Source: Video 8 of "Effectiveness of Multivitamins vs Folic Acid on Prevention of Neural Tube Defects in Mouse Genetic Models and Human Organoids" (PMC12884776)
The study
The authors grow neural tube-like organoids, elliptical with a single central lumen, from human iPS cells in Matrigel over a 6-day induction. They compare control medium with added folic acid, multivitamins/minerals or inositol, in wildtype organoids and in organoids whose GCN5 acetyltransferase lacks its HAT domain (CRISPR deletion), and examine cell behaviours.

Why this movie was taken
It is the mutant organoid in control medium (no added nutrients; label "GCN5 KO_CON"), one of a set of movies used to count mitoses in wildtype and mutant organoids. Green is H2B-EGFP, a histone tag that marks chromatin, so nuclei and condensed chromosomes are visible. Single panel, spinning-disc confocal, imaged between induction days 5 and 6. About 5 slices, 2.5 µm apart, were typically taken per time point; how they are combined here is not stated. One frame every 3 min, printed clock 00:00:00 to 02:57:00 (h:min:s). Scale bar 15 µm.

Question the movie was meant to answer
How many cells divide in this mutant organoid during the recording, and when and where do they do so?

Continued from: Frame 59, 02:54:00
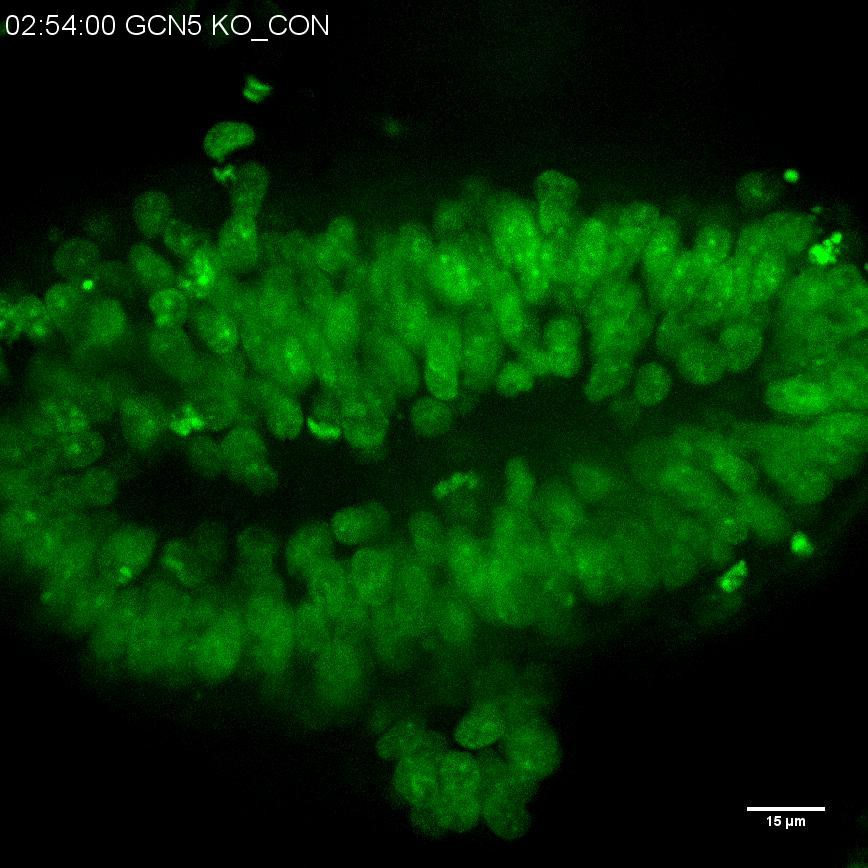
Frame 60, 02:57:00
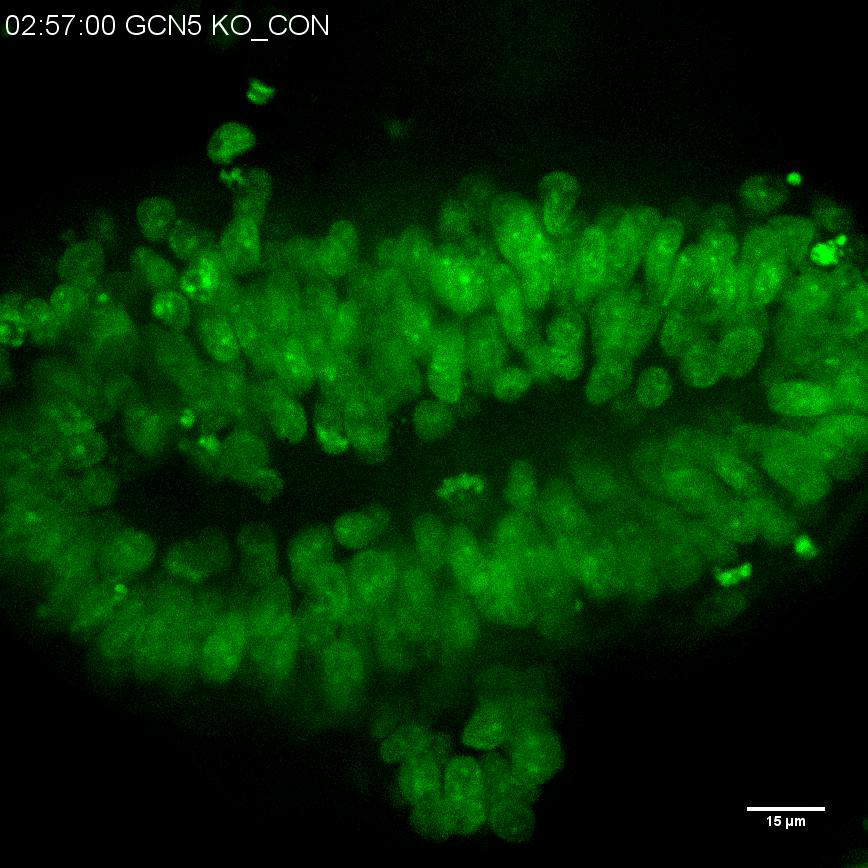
The organoid ends the recording still proliferating, with at least one cell caught before segregation. On the recently active wall, the chromosomes form a knobbly arc about 9 µm long, bowed toward the lumen. This is probably a tilting metaphase plate; one anaphase set is possible, but no sister appears. Opposite, the bright curved bar shortens into a dimmer crescent on a rounded body at the lumen, which fits a daughter beginning to decondense.

The clumped chromatin further along now appears as two small bodies about 6–7 µm apart. They are much smaller than the segregating sets seen earlier, and no plate preceded them, so fragmentation is the likelier reading.

Across the recording, I count about eleven well-supported segregations and three probable ones, mostly after 95 minutes. All lie beside the lumen except one about 10 µm from its visible edge. Apical mitosis therefore continues without the HAT domain or added nutrients, but the few slices may miss divisions, and any mutant effect needs the companion movies.

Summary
The organoid is a closed neuroepithelium whose nuclei occupy many depths of a pseudostratified wall. H2B-EGFP reports chromosome state, and nearly every convincing division lies beside the lumen, as expected if nuclei reach the apical surface to divide; one divides about 10 µm from the visible lumen edge. The recording opens with two mitoses already ending. One cell is then followed from a plate at 24 minutes to parting sets at 30 and telophase by 42, and a second segregates at 42–45. Few divisions follow over the next 50 minutes, although cells condense and align. Activity then rises: three cells are in mitosis at 90 minutes, three segregate at 99–102 and one at 117, and at least five are aligning at 126. Several plates release between 138 and 156 minutes, after which daughters rebuild their nuclei. A probable metaphase cell remains at 177. Bright fragmented bodies, mainly basal, probably mark dying cells; similar bodies occur in the wildtype companion movie. Basal return of daughters was never securely seen, partly because focus repeatedly shifted.

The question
This movie answers it partly. I count about eleven well-supported segregations: near 30, 45, 99, 102 (two cells), 117, 141, 144, 147, 150 and 156 minutes. Three more are probable: near 66 and 135, both seen nearly along the spindle, and near 171, where only one set is visible. The total is therefore about 11–14, excluding two mitoses already ending at the start and cells still unseparated at the end. They lie along both walls and at one end of the lumen. The frames at 36, 45, 102–105, 120, 144 and 153–156 show this best. Few slices and focus shifts make this probably an undercount. The movie cannot show a mutant or nutrient effect without counts from its companions.

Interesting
1. The steep divisions on the side walls (45, 102, 144 and 156 minutes, and perhaps 171) all fall on one wall, while those on the other are mostly planar; one at the lumen's end (117) is probably steep too. The walls may orient spindles differently, or one may be cut obliquely. The pattern is moderately certain, its cause is not. A wildtype companion organoid also shows divisions at differing angles, so this need not be a mutant effect. Full-depth imaging with spindle and apical junction markers would test it.

2. Time from a recognisable plate to segregation ranges from under 10 minutes (first division) to about 30 (117 to 147–150). Some cells may be held by the spindle checkpoint. The variation is fairly secure, but the wildtype companion also has a plate lasting about 40 minutes, so a GCN5 link is speculative. Test by timing many wildtype and mutant cells, with checkpoint inhibition and a check for phototoxicity.

3. A bright body about 3 µm across travels about 14 µm apically between 78 and 90 minutes, goes a little farther, reverses about 12 µm by 99, then runs about 18 µm to the lumen's edge by 108 and stays there. Such back-and-forth travel would suit apoptotic debris carried inside a neighbouring cell. The first movement is moderately certain; that one body made the whole journey is less so. Caspase and membrane reporters, with phagocytosis inhibition, would test this.

